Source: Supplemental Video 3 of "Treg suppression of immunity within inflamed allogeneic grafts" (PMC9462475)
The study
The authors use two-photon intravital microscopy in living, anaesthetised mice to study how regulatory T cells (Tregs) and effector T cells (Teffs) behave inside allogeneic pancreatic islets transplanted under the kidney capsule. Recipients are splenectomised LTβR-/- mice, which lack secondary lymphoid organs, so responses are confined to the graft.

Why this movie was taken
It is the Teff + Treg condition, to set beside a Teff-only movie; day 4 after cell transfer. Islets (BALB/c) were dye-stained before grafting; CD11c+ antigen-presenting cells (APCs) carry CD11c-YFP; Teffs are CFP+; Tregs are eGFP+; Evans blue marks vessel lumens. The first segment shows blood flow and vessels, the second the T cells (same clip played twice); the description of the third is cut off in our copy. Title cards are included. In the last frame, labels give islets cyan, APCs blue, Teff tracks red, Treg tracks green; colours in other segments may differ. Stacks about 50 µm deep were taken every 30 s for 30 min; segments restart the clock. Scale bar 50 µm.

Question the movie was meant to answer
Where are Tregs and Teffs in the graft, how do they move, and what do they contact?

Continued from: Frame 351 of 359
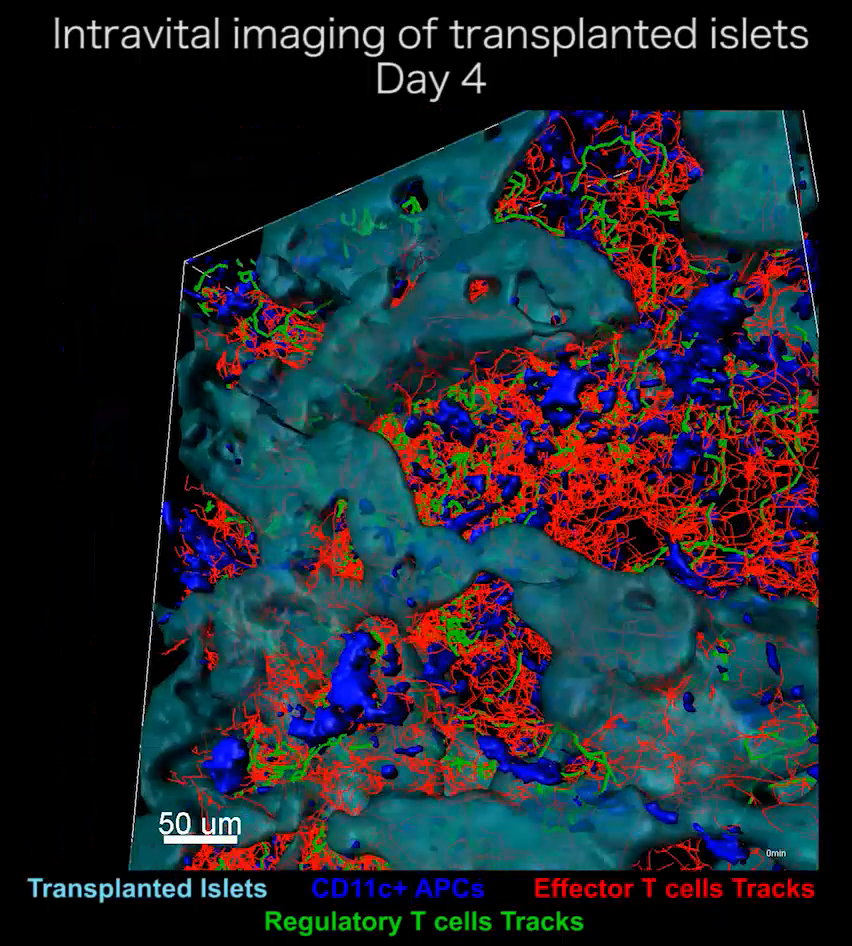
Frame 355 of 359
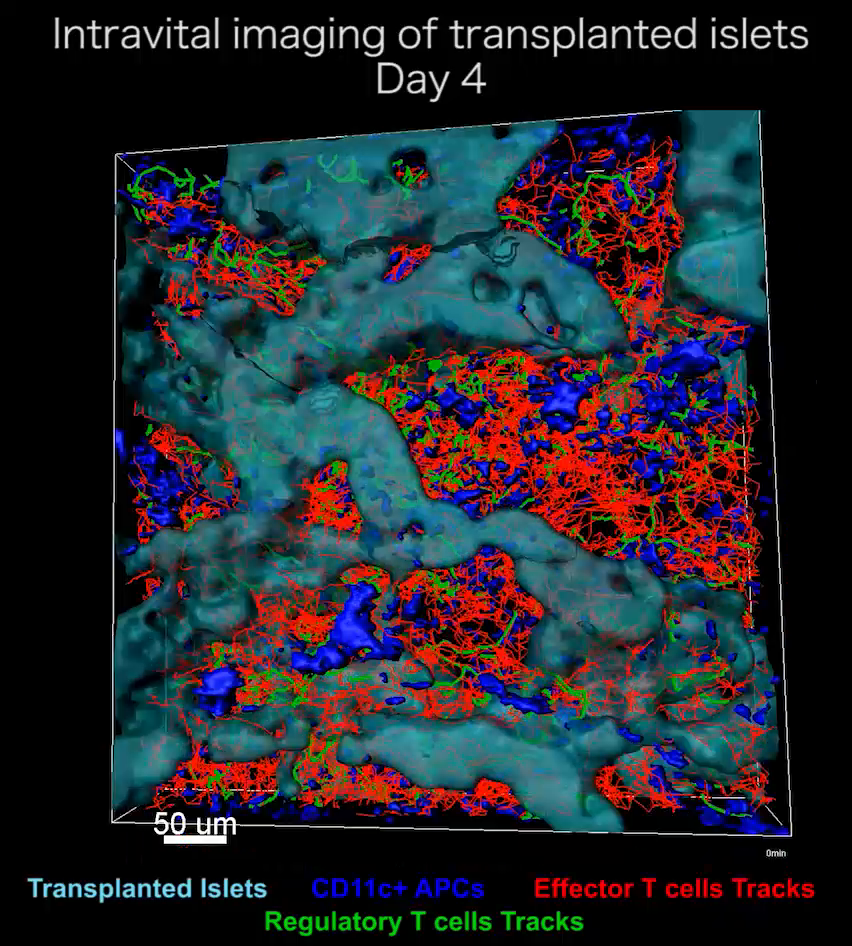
Teffs and Tregs probably move between APC-rich compartments through narrow gaps in the islet partitions. The clock stays at 0 min while the graft turns and backs out, so no cells moved, but the view now reaches the graft's lower margin. There, dense Teff paths run behind an elongated islet, and a corridor roughly 20-30 µm wide links them toward the zone with the large APC masses. Treg paths bunch within this corridor among Teff paths, so some Tregs may meet Teffs where traffic narrows, although paths pool different minutes and do not prove contact or passage by the same cell.

Beside the branched APC mass, a compact Teff patch includes short Treg paths, again in keeping with local searching by both populations.

The tight Teff mesh in one opening on this face of the upper islet disappears as the angle changes, so it lies deep in or behind that opening rather than filling it, which weakens it as evidence of entry into islet tissue. A neighbouring, elongated opening keeps its Teff paths and an APC through the turn, so it is a better candidate for a route.

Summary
The graft behaves as a perfused tissue that hosts its own immune encounters. Evans blue filled stable vessels around and through the islets for about 29 min, with no gross leakage; one fine capillary lost its dye over a short stretch (frames 38-98). In the T cell clip (0 to 27 min, then replayed), Teffs were densest in the APC-packed niche between islets, covering about 30% of it, roughly twice the field average. About half the Teff signal nevertheless overlay islets, which fill about half the view. Fewer Tregs were scattered among the Teffs. T cell patterns changed substantially within a minute or two while islets held and APCs changed much less, as many crawling cells would produce. Teffs thinned by about half from one APC pocket between about 12 and 20 min, with no net gain over the adjacent islet; exit or depth drift could explain this.

The reconstruction stays at 0 min and pools tracks over time. Teff paths form dense meshes around APCs, Treg paths run through the same compartments, and paths over islets look sparser and dimmer, partly because the surfaces hide them. Local antigen or chemokine cues probably keep T cells searching there, where Tregs could restrain APCs or Teffs. Islets persisted, but half an hour cannot demonstrate protection.

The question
The movie answers partly. Location is clearest: Teffs and Tregs share APC-rich spaces between islets through the imaged depth, with some in pockets set into islets (frames 109, 154, 249, 336, 355). Beside the Teff-only movie, Teff signal here is slightly less dense over islets than off them (ratio about 0.8-0.9), whereas without Tregs it is denser over islets (about 1.3-1.4). This fits Tregs keeping Teffs off graft cells, but it is one projected field each, with different islet packing. Movement is partly shown: T cells that could be followed moved a few µm/min, and Tregs ranged from one held within about 15 µm for 27 min to a neighbour moving over 40 µm in 8 min (frames 109-164); Treg paths range from compact knots to runs of 50-100 µm (frames 232, 291, 346), though broken tracks could shorten some. Contact is suggested, not proven: both populations overlap or border APCs and each other, but in projections or pooled tracks. The paper's close-up movie shows one Treg staying on an APC body from about 9 to 28 min while Teffs sit on the same body. Perivascular position is supported by matching the vessel and T cell segments: APC signal is low over the broad lumens and highest about 5-15 µm outside. Suppression itself is not measured here.

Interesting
1. One Treg stays over the large trunk for the whole clip while a second crawls past (frames 109-164). It may be held on the vessel wall, or inside the lumen, where perivascular CD11c+ cells could retain it; in NOD islets such cells lie close to T cells arrested in vessels (PMC6365440). Sure of the arrest; unsure of its side of the wall. Path-poor holes 30-50 µm wide (frame 291) may also be vessels, but could not be matched to them. Test: display Evans blue with the tracks and measure cell-to-vessel distance.

2. Openings in islets, on both faces of the upper islet, hold Teff or mixed Teff and Treg paths, some with an APC (frames 272, 336, 351). They may be perivascular entry routes where Tregs act locally. Sure that paths are concentrated there; unsure of entry, since one mesh lay deep in or behind its opening. Test: stain basement membrane, endothelium and insulin in the same graft, with and without Tregs.

3. Compact Teff and Treg paths border cohesive APC masses about 60 µm across (frames 342, 355), probably APC clusters serving as activation or suppression sites. Low to moderate confidence, as rendering can merge cells. Test: membrane-label APCs, image CD80/CD86 and T cell calcium, and compare contact times after Treg depletion or CTLA-4 blockade.

